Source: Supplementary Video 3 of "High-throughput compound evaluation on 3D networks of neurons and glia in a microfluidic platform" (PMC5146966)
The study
The authors embed human iPSC-derived neurons, with or without astrocytes, in Matrigel inside a 96-chip microfluidic plate (OrganoPlate), and use calcium imaging, neurite outgrowth and viability assays to evaluate compounds.

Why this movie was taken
It is a baseline recording of one microfluidic chip, with no test compound mentioned. iCell neurons (commercial, terminally differentiated, predominantly GABAergic and glutamatergic, healthy donor) were seeded in extracellular matrix in the gel channel and imaged at day 6 on a high-content system in wide-field mode. The calcium dye is Fluo-4 AM; in the paper's similar calcium images, warmer colours mean higher intracellular calcium. Frames were corrected for photobleaching, the minimum projection of the time lapse was subtracted from each frame, and frames were combined by a grouped projection (details cut off in the available text). Single panel, 210 frames; printed clock 00:00 to 01:59, apparently min:s. No scale bar is visible.

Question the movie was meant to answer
Does intracellular calcium in these neurons change over time without added compound, and if so, in which cells and with what timing across the chip?

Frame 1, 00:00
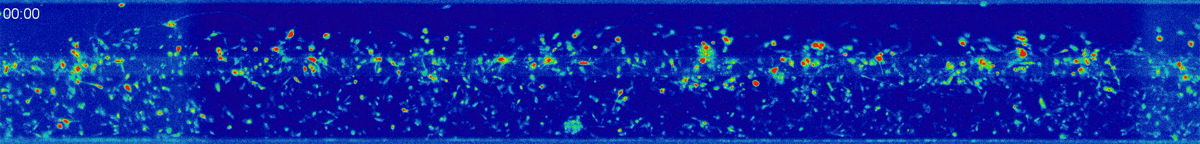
These human iPSC-derived neurons, a mainly GABAergic and glutamatergic mix, have had six days in matrix to extend neurites and possibly form synapses. When such neurons fire, depolarization opens voltage-gated calcium channels, and glutamate receptors can add further calcium entry. Pumps and exchangers then clear the calcium over seconds, so Fluo-4 reports spiking indirectly and slowly. With no compound added, the recording asks whether the cells generate calcium transients on their own, and whether they do so singly or together.

At the start, calcium signal is unevenly distributed among cells: a scattered minority of somata are high, while many neighbours are only modestly raised. Cells are densest in a band along the chip, probably near the gel edge, and sparser in the gel beside it. The almost empty strip on the other side is probably the medium lane. In the close-up, one strongly signalling soma has a process extending from it, and a faint, thin neurite appears to run between other cells, so some physical basis for communication exists, though synapses cannot be seen.

Because each pixel's minimum was subtracted, signal means calcium above that cell's own lowest level, not absolute calcium. One frame cannot separate a transient's peak from its decay, or show synchrony.

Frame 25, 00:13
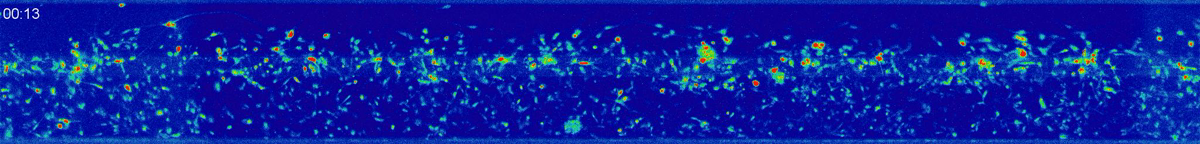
Individual neurons run through calcium transients of their own. In the dense band near one end of the chip, a soma climbs to its peak by about 4 s, then falls steadily to a modest level by 13 s. A fast rise and slower decay would fit calcium entry during a burst of firing followed by clearance, although release from internal stores could look similar. Its immediate neighbour stays high throughout, so this event is not shared locally. A small soma at the gel side of the band, further along, already repeats, peaking near 3, 8 and 11 s, as expected if short bursts alternate with clearance.

In a cluster near the opposite end, two adjoining somata step up together within about 1 s, between 7 and 8 s, and stay high. Shared input is possible, but cells this close also blur into each other. These quick rises involve only a small minority of cells, and no chip-wide synchronous event appears.

Most strongly signalling cells simply stay high. The subtracted minimum comes from the whole recording, so 13 s of steadiness cannot separate a long calcium plateau from slow drift or leftover resting dye signal. The gradual background fade at the chip ends is probably optical, so only cell-specific changes count as activity.

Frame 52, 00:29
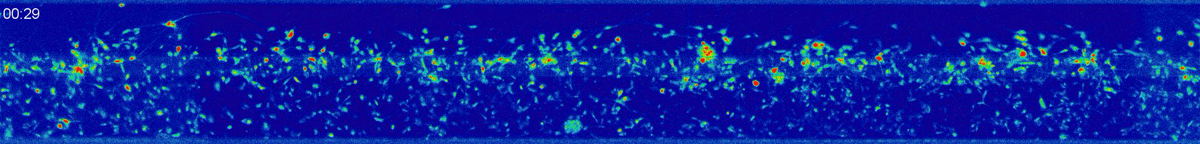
More neurons switch into a high-calcium state, and at least one holds it instead of recovering promptly. In the dense band beyond the large mid-chip cluster, a soma that was barely raised until about 17 s begins climbing by 18 to 19 s, peaks near 23 s and is still high at 29 s. Repeated firing could keep calcium entry ahead of clearance, though prolonged release from stores or slow extrusion would look similar. Several cells around it brighten more weakly within about 2 s, so they may share input. Scattered distant cells also switch on then, however, and with so many active at once chance overlap is a fair alternative. A nearby bright pair does not join in.

A soma in a separate cluster further along climbs in two steps, near 14 and 19 s, and remains up. In the gel below that part of the band, an almost silent cell gives a brief transient from 21 s, rising in under 2 s and losing half its signal in 3 to 4 s, the shape expected of a short burst.

Calcium also falls: near mid-chip an elongated cell that had been steadily high drops from about 24 s, while a cluster close by begins to pulse, peaking near 23 and 28 s. The large mid-chip cluster strengthens more slowly. Most cells hardly change quickly, so activity remains sparse and mostly asynchronous.

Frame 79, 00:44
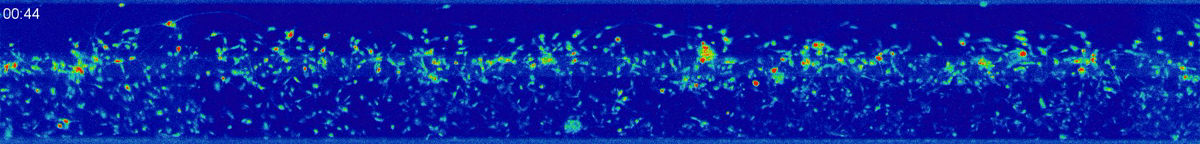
The neuron at the end of the chip that peaked near 4 s fires again, and this time calcium stays high. It sits near its low point at 29 s, is clearly rising by 31 s and is high by 34 s; after a slight dip near 36 s it climbs again and stays high through 44 s. The quick rise and long plateau would fit a burst followed by continued firing, with the dip perhaps a brief pause, though store release or slow clearance remains possible. The same cell giving a transient and then a plateau suggests that the two are different amounts of firing, not two kinds of cell. The soma touching it, already high, rises a little at the same moment, either through shared input or because their light overlaps.

Other onsets are scattered. Beyond the large mid-chip cluster one soma jumps at about 33 s and holds with brief dips. Nearer mid-chip, a soma close to the elongated cell that dropped climbs smoothly between about 34 and 42 s and then stays flat, a slower entry than a single burst would give.

Other neurons recover: the soma that climbed in two steps earlier loses nearly half its signal by 44 s, and the large mid-chip cluster softens. With these staggered onsets and mixed directions, the cells still look largely independent, with no chip-wide network burst.

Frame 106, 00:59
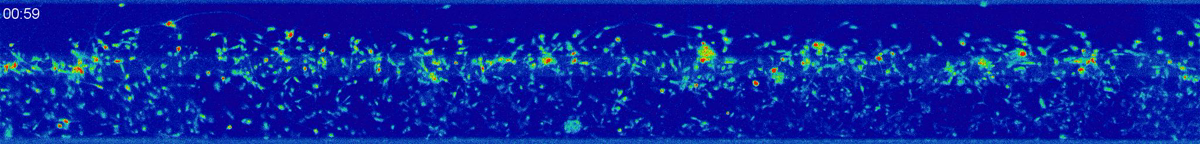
Repeated firing is now plain in several neurons, and one small neighbourhood may be co-active. In the dense part of the band beyond the large mid-chip cluster, the soma that switched on near 33 s peaks again near 47 s, falls until about 54 s and then rebounds near 56 s, so its calcium keeps being refilled by new events. A nearby soma, a thin process and an elongated cell in the gel below also brighten around 44 to 46 s and then subside at different rates. Shared synaptic input could produce this, though chance overlap remains possible. A cell beside the bright pair rises later, near 50 to 52 s, and is fading by 59 s, so the whole group is not locked together.

The elongated cell brightens again at 58 to 59 s, alone among them. The pulsing cluster nearer mid-chip peaks near 52 s, drops by 56 s and jumps at 59 s; its pulses, several seconds apart since 23 s, suggest recurrent bursts with clearance between them, although store-driven oscillations could look alike. Not far from that cluster, a soma that had switched on near 18 s and partly recovered rises again by about 50 s and largely stays up. Most other cells show no quick change, so activity across the chip remains unsynchronized.

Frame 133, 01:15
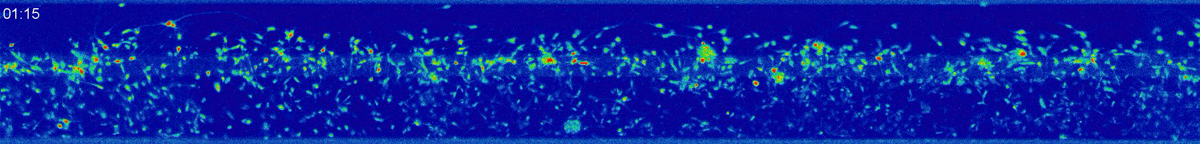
High-calcium states prove reversible in both directions. At the end of the chip, the repeatedly active neuron of the touching pair peaks again at 1:02, then falls over about 10 s to a moderate level, while its partner drops less. The fall suggests that firing has eased and that pumps and exchangers are catching up, though ending store release would look similar. Other cells rise over the same seconds, so bleaching or focus drift cannot easily explain the fall.

Near mid-chip, the elongated cell that lost its signal after 0:24 regains it within about 5 s from 1:00 and holds through 1:15. Leaving and re-entering a steady high state argues against injury or dye loss as the reason for its fall, although its signal is close to the display ceiling, so the two plateau heights cannot be compared. The pulsing cluster beside it changes mode at the same time, from separate pulses to a sustained high level, as would happen if bursts came faster than calcium could be cleared. The two neighbours may share drive here, but this is a single coincidence.

Below the band, a sparsely surrounded soma in the gel rises from about 1:07 in steps, peaks near 1:13 to 1:14 and starts to ease. Calcium entry apparently adds up over several bursts, and transients are not confined to crowded regions. Most other onsets are seconds apart, which favours cell-by-cell excitability over a shared network burst, although sparse synaptic drive remains possible.

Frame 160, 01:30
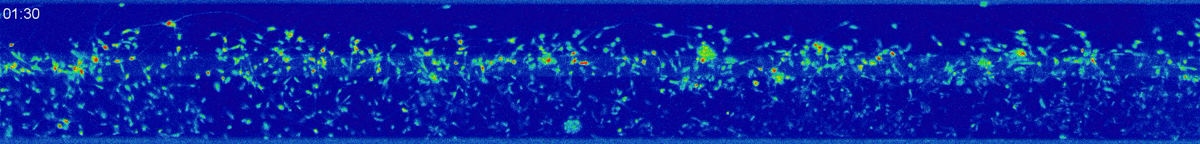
Neurons are still switching in and out of high-calcium states one at a time, sometimes in opposite directions within the same neighbourhood. Toward the far end of the chip, a soma at the edge of a small clump is high until about 1:19, slips by 1:20 to 1:22, and by about 1:25 has merged with the modest level of the cells beside it. Firing has probably stopped, letting pumps and exchangers clear calcium over several seconds, though the end of store release would look alike. Just above it, a small soma climbs by 1:24 and stays up, so a shared input or focus shift does not readily explain the fall.

Two somata in the band, far apart, rise again by about 1:20 and hold: one short of mid-chip, the other beyond the large mid-chip cluster. Both have fired before, so these are recurrences. Their similar timing hints at common drive, but coincidence remains likely with so few cells involved. Away from the band, a gel cell that had been almost silent for over a minute gives a first transient at about 1:20 and another by 1:27, so a quiet cell is not necessarily an inexcitable one.

A bright isolated soma in the gel dims smoothly, with no step or onset; a decline this even may be leftover bleaching as easily as falling calcium. No network-wide burst appears.

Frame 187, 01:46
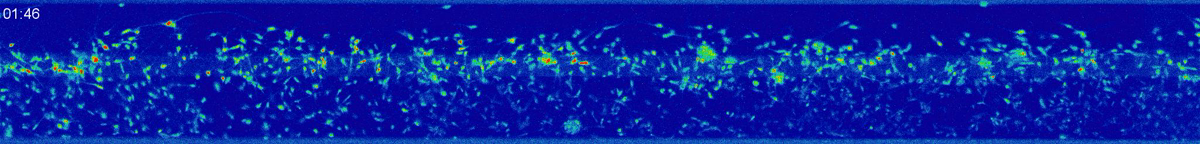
A small group of neurons in the band beyond the large mid-chip cluster becomes active almost together. An upper soma and an elongated cell in the gel below rise by 1:38, a central soma follows by 1:40, and a faint process leading away from it becomes visible. The elongated cell is fading by 1:43, while the two somata begin easing only by 1:46. The central soma last switched on near 19 s, when the upper soma also brightened, and the elongated cell also joined the 46 s event with different partners. Overlapping but changing membership is what weak, unreliable synaptic coupling could give, but several independently bursting cells would also coincide from time to time, and no synapse is visible. The different decays probably reflect how long each cell keeps firing and how fast it clears calcium.

The adjacent bright pair has been dimming gradually through the recording and now declines faster from about 1:30, and a nearby bright soma peaks around 1:35 and then falls, so any coordination stays local. Single somata at each end of the chip rise by about 1:40 to 1:43 and hold; the far one is the clump soma that fell after 1:19, so its silence was only a pause. There is still no chip-wide burst.

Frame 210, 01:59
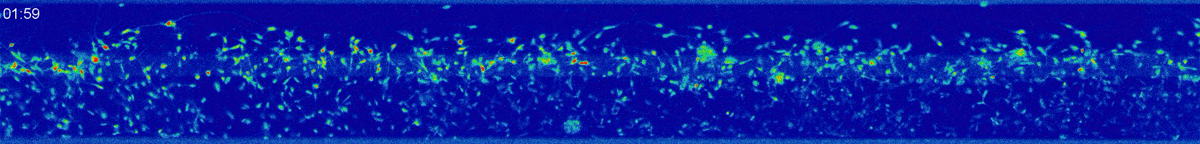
Neurons in the band beyond the large mid-chip cluster fire again, but they are only loosely coupled. One soma peaks at 1:48, subsides by 1:54 and peaks again at 1:59, so its calcium entry recurs after about 11 s. An elongated cell in the gel below also peaks at 1:48, with signal along both thin processes, as expected if depolarization spread through it; it fades within seconds and misses the 1:59 event. A third soma instead peaks around 1:50 and has fallen by 1:59. Sparse synaptic drive may sometimes recruit these cells together, but the mismatch weakens the case for reliable shared input; intrinsic bursting or store-driven oscillation remains possible.

Closer to mid-chip, the pulsing cluster steps downward to a low near 1:57 to 1:58, with a pulse near 1:51 along the way, and brightens again by 1:59: its bursts now come too sparsely to hold calcium up. A separate soma rises by 1:50 to 1:52 and stays up. Short of mid-chip, another soma that had been declining for half a minute more than doubles its signal between about 1:53 and 1:59, so new strong onsets continue to the end. Over two minutes without compound, activity has been spontaneous but sparse: transients, many of them recurrent, reversible plateaus and local coincidences, with no visible chip-wide burst.

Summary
Human iPSC-derived neurons in matrix generate calcium transients without added compound. Firing probably opens voltage-gated calcium channels, and pumps and exchangers then clear the calcium; isolated events rise in 1 to 2 s and typically lose half their signal in about 3 s. One soma at the starting end shows the range: a transient peaking at about 0:04, a low point near 0:29, a plateau from 0:31 to 0:34 onward, a partial recovery after 1:02, and further events. Many active cells repeat, some every 5 to 12 s. Near mid-chip an elongated cell left a high state after 0:24 and re-entered it from 1:00, while a cluster beside it passed from separate pulses to a sustained level. From 1:07 a sparsely surrounded gel soma rose in steps and recovered. Beyond the large mid-chip cluster, changing sets of neurons brightened nearly together around 0:19, 0:46 and 1:38 to 1:40, and some again near 1:48. High signal became rarer along most of the chip, most steeply from mid-chip to the far end. No chip-wide burst appeared.

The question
Yes: calcium changes over time in individual neurons without added compound. Of about 480 tracked cells, roughly one in five made at least one quick rise, and about half of these made three or more. The best evidence is 0:00 to 0:34 (one cell's transient, recovery and plateau), 0:24 to 1:06 (a plateau lost and regained), 1:07 to 1:20 (a gel transient) and 1:38 to 1:59 (recurrence). Onsets were scattered along the band and in the gel throughout; their busiest moment, near 0:19, was no busier than independent cells would often produce. In the paper's companion recordings of similar chips, quick rises almost vanished after tetrodotoxin and became fewer after GABA, but persisted after medium alone, so most such events in these cultures probably depend on action potentials. Tetrodotoxin likewise abolished calcium oscillations in another human iPSC-derived neuron culture (PMC5098163). True event rates remain uncertain, because wide-field signal overlaps in clusters, background subtraction and grouped projection alter traces, and bleaching correction may hide or create slow trends.

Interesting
First, one neighbourhood beyond the large mid-chip cluster was repeatedly co-active. It could be a small synaptic circuit, but its membership changed and its largest coincidences were no bigger than shuffled timing gives; confidence is low. Longer recordings with glutamate and GABA receptor blockers would test this. At six days this may simply be early: in the other system, astrocyte co-cultures developed synchronized activity three to four weeks after plating (PMC5098163).

Second, some neurons hold calcium high for many seconds and then recover, and the same cell can show both transients and plateaus. Pulses that merge into a plateau suggest faster firing outrunning clearance, but store release or slow extrusion could also contribute. I am fairly sure of the plateaus, less of their cause. Following single cells from plateau into tetrodotoxin, with voltage imaging or store depletion, would separate these.

Third, the brightest cells faded smoothly, and high signal declined along most of the chip, least just short of mid-chip. Regional differences in excitability, nutrient supply or cell health are possible, but residual bleaching, focus tilt or the correction itself may explain it; biological confidence is low. Raw traces, a calcium-insensitive dye, reversed chip orientation and viability staining would help.

